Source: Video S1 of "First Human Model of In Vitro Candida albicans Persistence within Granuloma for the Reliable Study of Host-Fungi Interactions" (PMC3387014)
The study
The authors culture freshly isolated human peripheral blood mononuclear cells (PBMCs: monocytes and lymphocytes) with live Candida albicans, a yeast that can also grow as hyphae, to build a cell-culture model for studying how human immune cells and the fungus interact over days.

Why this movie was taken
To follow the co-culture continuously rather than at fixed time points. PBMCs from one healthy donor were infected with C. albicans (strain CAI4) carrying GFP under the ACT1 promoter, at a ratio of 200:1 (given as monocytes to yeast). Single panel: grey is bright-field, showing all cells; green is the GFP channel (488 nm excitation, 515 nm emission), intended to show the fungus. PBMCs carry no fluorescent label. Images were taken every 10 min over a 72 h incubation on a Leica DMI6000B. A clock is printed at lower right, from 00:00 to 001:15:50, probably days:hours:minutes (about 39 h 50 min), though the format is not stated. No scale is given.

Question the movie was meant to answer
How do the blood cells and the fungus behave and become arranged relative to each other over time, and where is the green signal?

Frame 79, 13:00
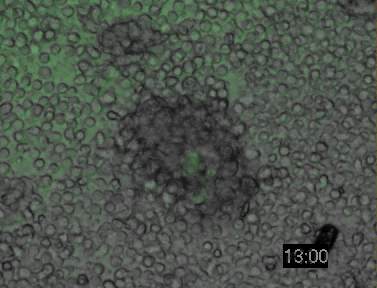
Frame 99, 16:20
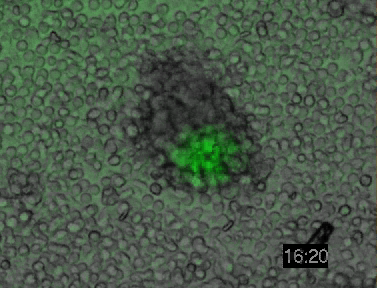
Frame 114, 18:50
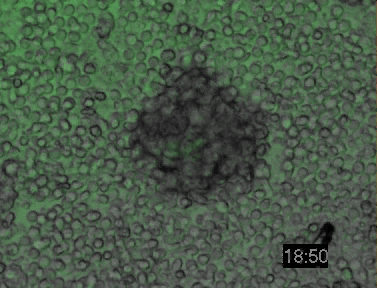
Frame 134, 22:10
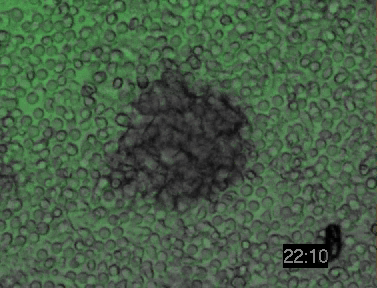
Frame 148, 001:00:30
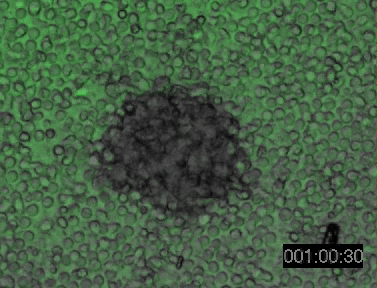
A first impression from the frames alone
GFP surge followed by slow loss: a possible release event inside the aggregate. Seen: GFP is faint and broken at 15:40, a bright disc several cells wide at 16:20, about a third of peak by 17:40, and almost gone by 18:50. The rise takes about 30 min and the loss 2-3 h. Dark gaps, some roughly cell-sized, lie inside the bright zone at 16:20-16:40, so signal may lie around as well as inside blood cells. The bright zone looks at least comparable to the scattered starting signal. Established: fungal doubling and new GFP synthesis are too slow for the jump, and EGFP dims in acid. Inference: fungus could have grown hidden for about 7 h and then been uncovered. Alternatively, phagosomes or host cells ruptured together, neutralised the GFP and let it leak away. The fast rise and slow decay fit a rupture as well as they fit shuffling cells. The surge could be a discrete host-cell death or fungal escape event followed by re-containment.

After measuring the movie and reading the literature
Hidden fungus flashes bright, then fades from view
In one clump of human blood cells in one movie, the green signal of a yeast nearly vanished, flared up within about 40 minutes and then shrank inward and faded over about two hours; the movie cannot show whether cells uncovered and re-covered it or something inside the clump burst.

What decides the question could not be tested: the movie has no depth, membrane or pH measurement, and only 1 event in 1 aggregate was recorded. The other five movies are views of fixed samples.

The flash itself is real. Green fungus seen at the start is gathered up by blood cells, and between 08:10 and 09:50 its visible signal falls from 23,276 to 1,009 as aggregates merge. Only faint spots remain for six hours. Then signal climbs from 3,120 at 15:50 to 125,824 at 16:30, holds until 16:50, and declines with a half-life near 34 min to 10% at 18:50. Sharpness is steady. A haze step at 16:10 is among the largest in the movie, but it is about 5 grey levels against more than 100 in the disc.

Did something burst? A leaking spot should broaden and light up its surroundings. Instead the fitted width roughly halves while the spot moves about 37 pixels inward, more narrowing than I calculate the display floor alone would give. Green around the disc, relative to distant field, shows no lasting rise; a two-unit rise below it lasts two frames. So the leak is disfavoured, not excluded. The sudden rise is ambiguous: it could be acid-dimmed GFP recovering, as phagosome tears and pH flashes are known with this fungus, or cells moving off the patch.

I lean to brief exposure and re-covering, at about 45%. The earlier disappearance of the same patch happened as cells covered it, and the later loss looks like fungus drawn inward. Several measurements do not help this reading. The aggregate's footprint hardly changes, no roll could be tracked, and its internal pattern is somewhat better preserved than the far field. In widefield imaging, defocus alone should not remove light. Dark gaps do not locate GFP, since haze shows the same cell-shaped modulation.

Peak signal is 1.6 times the visible start, a lower bound, and 5.2 times the pre-burial signal. Hidden growth may contribute, although colony counts at this ratio, in another strain, fall by day 1.

The source paper prints the event in Figure 3A while its text mentions only low fluorescence and fusion. The nearest follow-up, PMC5203659, reports fusion and hyphal spread but no flash in the passages read. What is left is a measurement of an uncommented event and an open cause: a lead for depth-resolved imaging with a membrane dye, not evidence of release.

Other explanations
1. Phagosome rupture or host-cell lysis that restores acid-dimmed GFP, then re-dimming (about 22%). Untested: no pH or membrane dye. For: fast, largely in-place brightening; phagosome tears and pH flashes with hyphal growth are published. Against: living yeast buffer their cytosol (established knowledge), so the fungus itself would have to be acidified; no burst or hyphae recognised in bright field, though resolution is too low for that absence to count much. The leak half is disfavoured: the spot narrows, and green below and beside the disc minus far field shows no lasting rise (about -2 to -6 throughout). Counter-evidence: the region below rises by about 2 units at 16:30-16:40 (-4.9 at 15:50 to -2.7 and -2.5) and is back to -4.3 at 16:50; glow from the disc or a small leak could do this. A leak under the floor is not excluded.
2. Hidden growth, then uncovering (about 13%; may add to the best explanation). For: peak 5.2x the pre-burial signal needs only 2-3 doublings in 7-8 h. Against: CFU at 200:1 falls sharply by day 1 in Figure 1A, though in another strain and a whole well; growth alone does not explain disappearance.
3. Autofluorescence or filling of dying host cells, not fungal GFP (about 10%). For: bright bodies at 16:50-17:10 look host-cell sized. Against: the site coincides with the fungal spots, and overlay or lensing gives such shapes in haze too.
4. Exposure, focus or splice artefact (about 6%). For: the haze step at 16:10. Against: steady sharpness; duration and local extent; same event in Figure 3A, although that figure comes from the same recording and is not an independent repeat.
Remaining about 4%: unlisted.

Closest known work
Nearest: PMC3387014 (source, opened): Figure 3A prints the event without describing it. What is left as new is only its measurement (speed, inward narrowing, no lasting rise around it) and the question of cause.
PMC5203659 (opened at passages): same group, strain and imaging; fusion of infiltrates and filamentous dissemination of GFP fungus. No early transient flash in the passages read; its videos were not available to me.
PMC6134096 (opened at passages): hyphal expansion tears phagosomes, with pH flashes then lasting alkalinization, mostly without macrophage lysis. Nearest to the proposed mechanism; differs in using single macrophages and a pH probe, not fungal GFP in an aggregate.
PMC8602704 (opened at passages): GSDMD-dependent escape from mouse macrophages with propidium iodide; no flash and re-containment in the passages read.
PMC3953444, PMC4888881: abstract openings only; leads.

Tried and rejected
Large exposure or focus jump: rejected; a small offset at 16:10 remains possible. Lasting brightening of the surround, as a leak would give: not seen, apart from about 2 units for two frames below the disc. This null has no positive control, so it is weak. Cell-shaped patches or dark gaps to place GFP: rejected. Tracking roll or cell sliding: failed; aggregate NCC 0.22-0.42 and about 0.25 with no fall over 1-6 frames, so mostly unrelated texture. Green grains: high-pass NCC 0.46 at 10 min, 0.28 at 60 min, against 0.21-0.25 for haze, so grains persist one or a few frames. Fixed-window sum failed after frame 107 and was replaced. The slow rise in frames 120-208 follows the haze and was not read as fungus.

